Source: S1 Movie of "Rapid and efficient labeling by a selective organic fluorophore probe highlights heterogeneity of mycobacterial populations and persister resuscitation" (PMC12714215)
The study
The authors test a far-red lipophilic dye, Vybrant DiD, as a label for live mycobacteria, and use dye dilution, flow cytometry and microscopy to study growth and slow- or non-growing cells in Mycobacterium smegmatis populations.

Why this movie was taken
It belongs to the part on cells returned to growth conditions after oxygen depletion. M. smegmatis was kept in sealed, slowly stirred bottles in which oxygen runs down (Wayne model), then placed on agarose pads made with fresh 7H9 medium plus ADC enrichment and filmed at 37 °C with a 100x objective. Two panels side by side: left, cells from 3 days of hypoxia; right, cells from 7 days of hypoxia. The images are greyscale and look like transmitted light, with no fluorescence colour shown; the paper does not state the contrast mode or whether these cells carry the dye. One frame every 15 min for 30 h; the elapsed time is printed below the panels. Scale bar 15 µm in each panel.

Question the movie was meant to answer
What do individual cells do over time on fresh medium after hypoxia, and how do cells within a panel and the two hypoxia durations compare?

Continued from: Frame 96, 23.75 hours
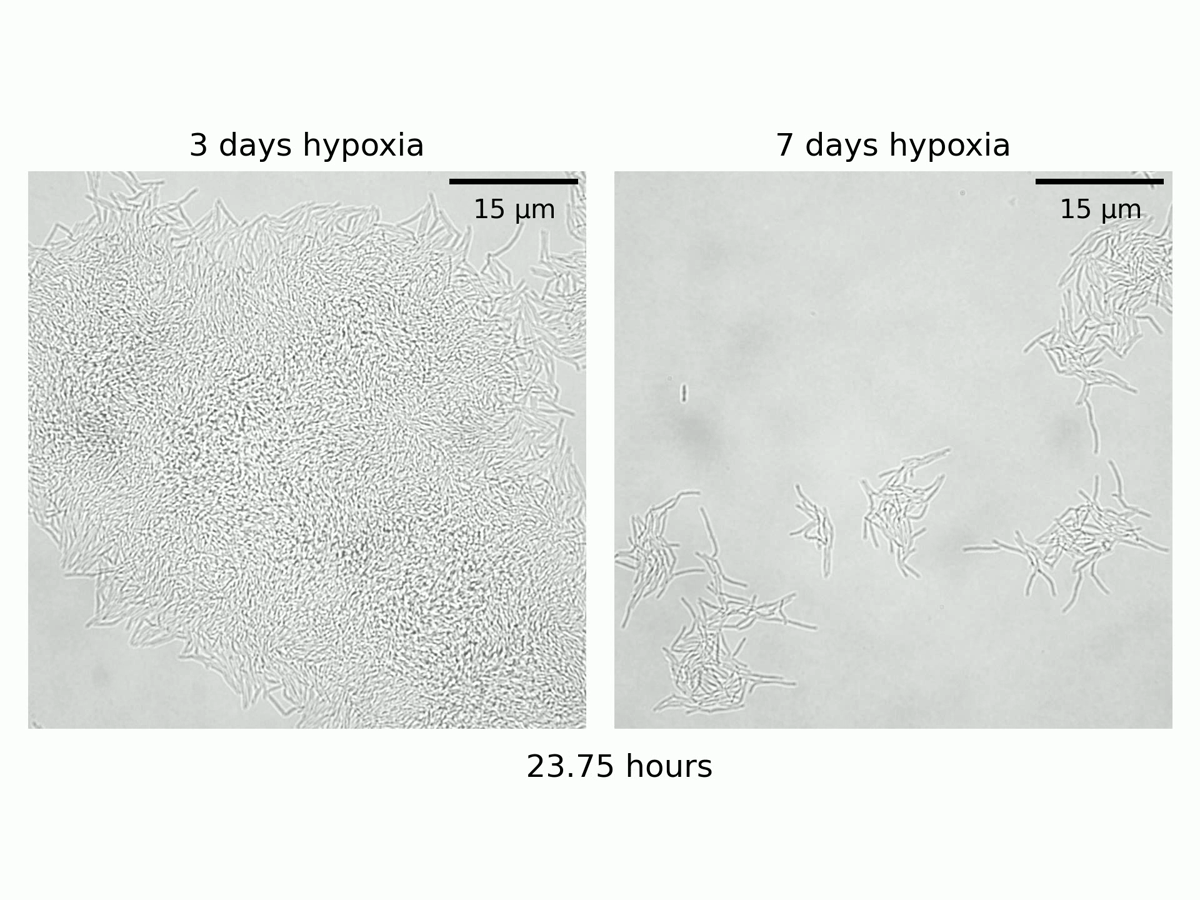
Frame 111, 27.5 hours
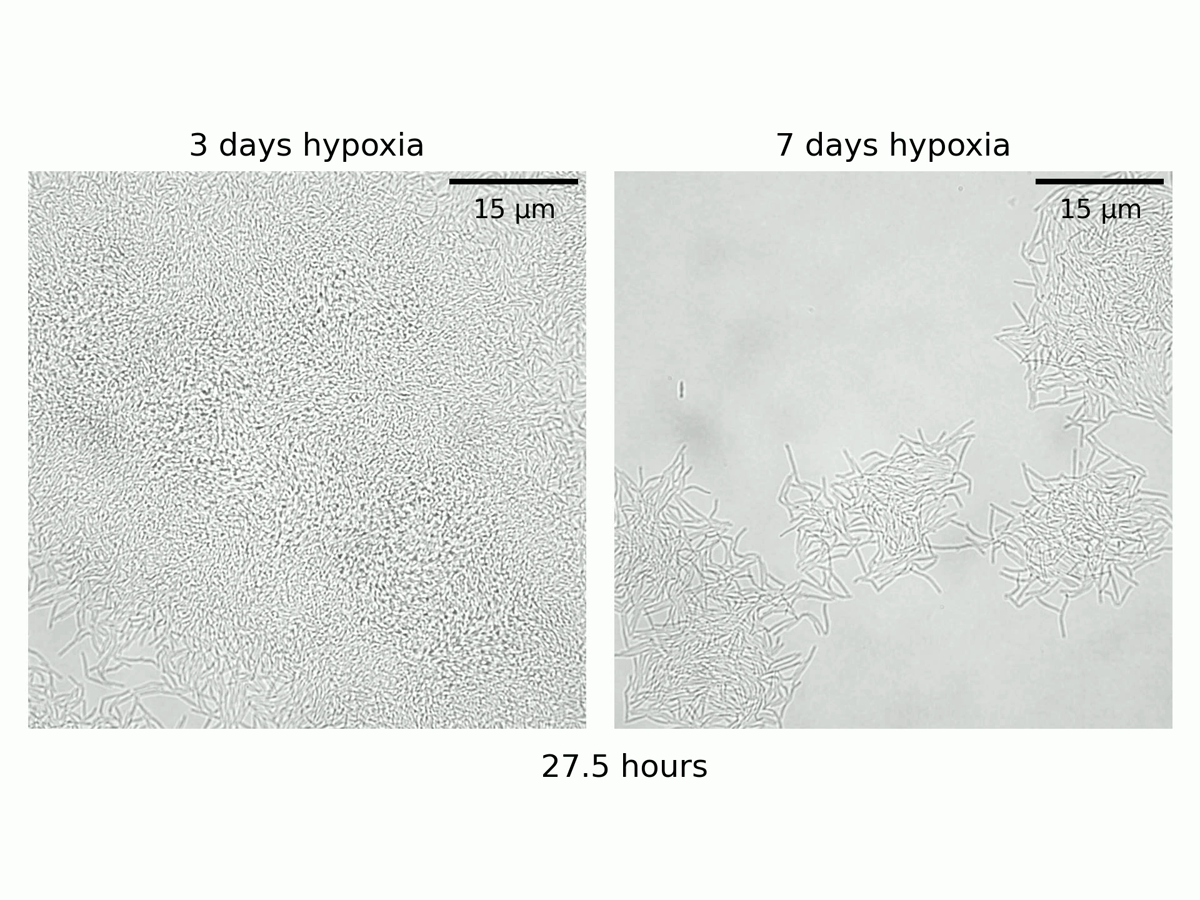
The 7-day lineages are still multiplying, and their separate microcolonies are joining into a chain, as the 3-day groups did many hours earlier. By about 26 hours rods of the late starter's colony touch the neighbouring star, a single file of rods links the star to the lower-right colony, and another file connects that colony to the upper-right one. By 27.5 hours the late starter's descendants also reach the lower-left colony. These first bridges are one or two rods wide, so the colonies meet through their leading tips before their bodies fuse. The lower-right colony's interior fills in as splayed cells elongate, divide and pack. Most rods remain individually resolved, so these colonies are probably still largely one layer. Starting numbers differ, so the timing of merger is not an exact measure of lag.

The 3-day sheet closes its upper gaps and advances into the lower-left corner, where loose, flat rods mark the remaining edge. Continued advance shows that cells are still growing somewhere in the sheet, but crowding hides whether its interior has slowed.

The beaded rod remains about 2 µm. Such a cell would barely affect bulk regrowth, and its viability is still unknown.

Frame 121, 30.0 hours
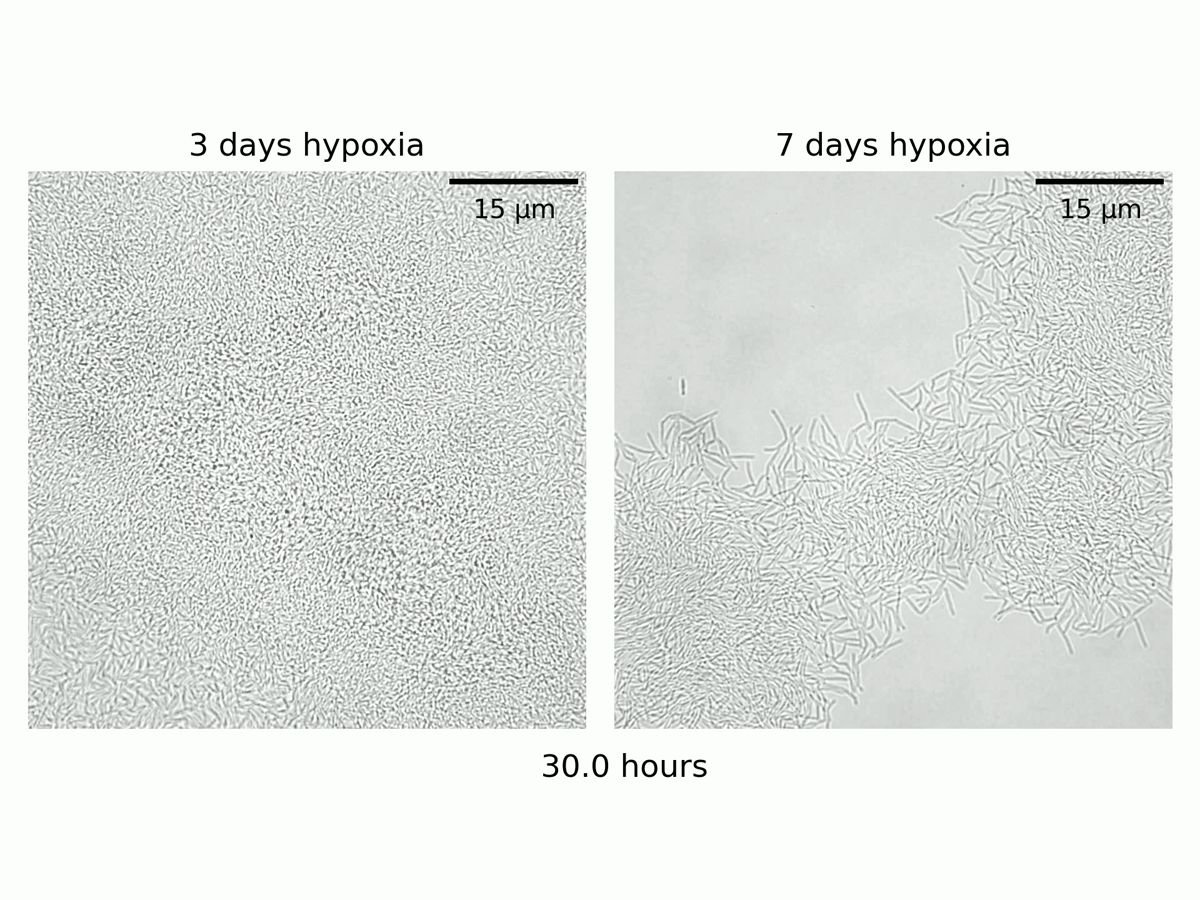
The 7-day lineages have rebuilt a continuous population. The lower-left and central colonies close the gaps between them by about 28.75 hours, and the upper-right colony joins the centre directly at around 29.25 hours. Covered area rises about 1.6-fold in 2.5 hours, below the 1.8-fold expected for a three-hour doubling. Cells leaving across the field edge and closer packing probably account for much of this, since the same lineages had doubled in less than three hours while still spread out. Once restarted, these cells therefore show little sign of a lasting growth defect. The lower-left interior is becoming tightly packed and finely dotted, perhaps the first tilting or stacking there.

The 3-day sheet closes its last bare corner by about 28.25 hours. With no free edge left, its continuing growth can no longer be measured, and the interior may have slowed unnoticed.

The beaded rod is still about 2 µm long after 30 hours, with growing relatives only 2-3 µm away, so neither fresh medium nor active neighbours nearby have roused it. Only a viability or regrowth test could separate death from deep dormancy.

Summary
*M. smegmatis* stops replicating as oxygen runs out, and needs air and nutrients to resume respiration and polar wall synthesis. At time zero, the hypoxic cells of both populations were short rods of about 2 µm or less. The 3-day groups began elongating at about 1.75-3.75 hours, then grew at a pace consistent with a doubling time near three hours. Sharp, lasting bends appeared in crowded groups from about 5 hours, and clearer hinges at 6.5-7.25 hours suggest V-snapping divisions, although septa were not resolved. Their groups met from 8.75 hours, fused into a sheet by 20 hours and filled the field by about 28.25 hours.

Most 7-day cells stayed still until about 8-10 hours, with a few starting at 11-12. Apparent V-snaps followed from about 13 hours, and colonies joined between 21 and 29.25 hours. First elongation was a little slow in some rods, but covered area later doubled in under three hours. Longer hypoxia therefore mainly extended the lag, probably because more had to be repaired or resynthesised. Three 7-day rods were never seen to grow: one isolated and beaded, two short and dark.

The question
The movie partly answers the question. All followed 3-day cells and most 7-day cells recover, but first growth typically comes six to seven hours later after 7 days of hypoxia. The 5.75- and 8.0-hour frames show this best: 3-day groups are elongating and then bending while nearly all 7-day rods are unchanged. By 16.25 hours most 7-day rods have grown, and by 30 hours they form a connected population. Restart times differ by about two hours among 3-day groups and three to four among 7-day groups, and arrested rods lie beside growing ones. With one small field per condition, unequal starting numbers and later crowding, the movie cannot give survival fractions, full lag distributions or lineages.

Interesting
1. Two short, dark 7-day rods stay unchanged until a growing colony hides them after 22 hours, although cells touching them restart by 9-11 hours. The beaded rod stays silent for 30 hours. Shared medium makes a local shortage unlikely for the dark pair, so the difference probably lies within the cells: death or deep dormancy. The arrest while visible is certain; its cause is not. Membrane-potential and permeability dyes, inclusion stains and longer filming or resuscitation factors could test this.

2. Restarting rods more than double in length before their first apparent division: three isolated 7-day rods go from about 1.7-1.8 µm to about 4-5 µm before bending sharply. Small starved *M. smegmatis* likewise grow to full length before their numbers rise (PMC4909757), so shortened cells may have to regain a size threshold. I am fairly sure of the lengths, less of the division time, since a septum can precede the bend. Wag31 or FtsZ reporters with a DNA-replication marker would time septation and replication against length.

3. The 3-day sheet's interior turns dotted from about 18 hours while its margin stays flat. Crowding may tilt or stack rods, creating unequal oxygen access. This is probable, though defocus could contribute. Confocal height maps with an oxygen or DosR reporter would test it.

